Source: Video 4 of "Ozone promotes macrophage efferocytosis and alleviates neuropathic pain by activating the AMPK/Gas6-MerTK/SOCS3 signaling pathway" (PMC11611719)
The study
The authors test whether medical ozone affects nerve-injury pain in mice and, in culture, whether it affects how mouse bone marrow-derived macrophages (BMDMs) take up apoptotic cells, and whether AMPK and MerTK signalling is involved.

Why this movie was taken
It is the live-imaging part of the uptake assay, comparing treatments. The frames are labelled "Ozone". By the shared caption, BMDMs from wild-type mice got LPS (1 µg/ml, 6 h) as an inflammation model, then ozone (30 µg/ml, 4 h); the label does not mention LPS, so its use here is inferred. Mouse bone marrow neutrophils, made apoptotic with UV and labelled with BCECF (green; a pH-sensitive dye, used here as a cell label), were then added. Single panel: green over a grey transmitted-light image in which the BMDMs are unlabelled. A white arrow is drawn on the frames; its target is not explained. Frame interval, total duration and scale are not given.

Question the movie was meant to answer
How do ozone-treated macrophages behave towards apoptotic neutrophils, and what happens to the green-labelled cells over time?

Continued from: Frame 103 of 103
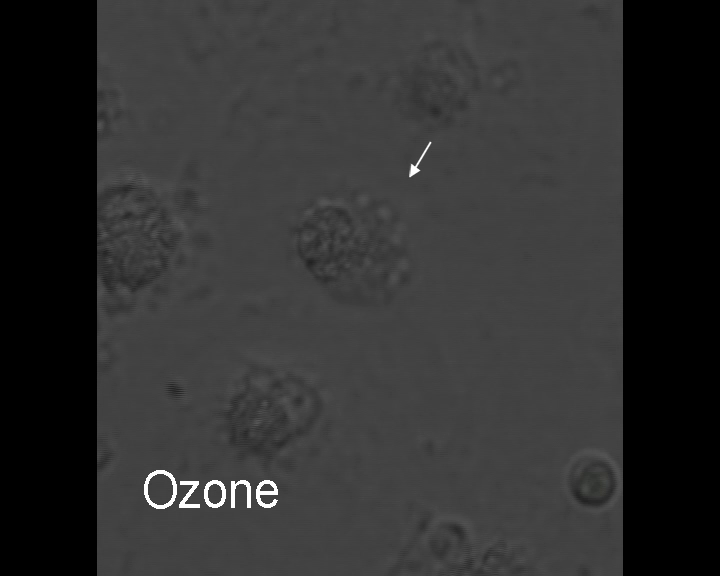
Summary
Efferocytosis depends on macrophages recognising apoptotic cells, wrapping them with actin-driven membrane and digesting them in acidifying phagosomes. In other work, phosphatidylserine, bridged to MerTK, helps trigger this. Time is given only as frame number.

Here, macrophages repeatedly extend and withdraw ruffles, probably surveying their surroundings; a neighbour's strand meets the first BCECF-labelled neutrophil around frame 2 and withdraws. That neutrophil lies beside the central macrophage at frame 1, swings away and back around frames 19–31, then stays close, suggesting initially weak attachment. Its BCECF drops abruptly between frames 36 and 38 and is almost gone by frame 41, while the second neutrophil keeps its signal. A rounded granular body of similar size remains at the corpse site (frame 54), a smaller pale-cored body appears within it (about 65–71), and the bulge is then pulled into the macrophage (76–80), whose granules gather into a cluster. This fits rupture of the corpse followed by clearance of its remains, or engulfment followed by acidification. The second neutrophil, after two abrupt detection-like jumps in brightness (60 and 63), loses BCECF gradually from about frame 64 to 103, clear of any macrophage.

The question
The movie answers the question partly. Under the ozone label, macrophages remain motile, and one stays beside an apoptotic neutrophil that loses nearly all BCECF. The later incorporation of the corpse site makes uptake plausible, but no closing cup or labelled phagosome is seen, so neither engulfment nor digestion is proven. BCECF loss alone cannot count as uptake: the second neutrophil also fades without macrophage contact, and in the companion LPS+Ozone movie a neutrophil outside any visible phagosome loses its dye within a few frames and leaves a round ghost. In the companion saline movie, by contrast, a neutrophil moves inside the macrophage's outline while still bright and fades only later. In the companion LPS movie one neutrophil stays bright beside a macrophage throughout. These are single fields without a time scale, so they cannot show that ozone changes clearance, or that AMPK or MerTK is involved.

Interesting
1. The two neutrophils lose BCECF differently: abruptly beside a macrophage (frames 36–38), gradually away from one (64–103). The first loss comes while the corpse is still at the macrophage's edge, which favours membrane rupture over phagosomal quenching; the second could reflect bleaching or leakage. The difference is clear, its cause uncertain. Ratiometric BCECF, propidium iodide and a pH-insensitive label, with bafilomycin and macrophage-free controls, would separate these.

2. The first neutrophil swings away from the macrophage and returns several times (frames 19–31), passing a small dark body that stays nearly in place until about frame 28. This could be reversible tethering around an anchor before firm adhesion, or fluid motion past debris; confidence in tethering is low. Faster imaging with a macrophage membrane label, using annexin V to mask phosphatidylserine or a MerTK inhibitor, would test it.

3. The macrophages look flat and faint at frame 1 but more compact and sharply bordered by frames 76–103. They could be contracting in response to ozone or illumination, although focus may contribute; LPS is an unlikely cause here, because a separate movie carries the label LPS+Ozone. Confidence is moderate to low. Volumetric membrane imaging, untreated and low-light controls, and myosin inhibition would test this.

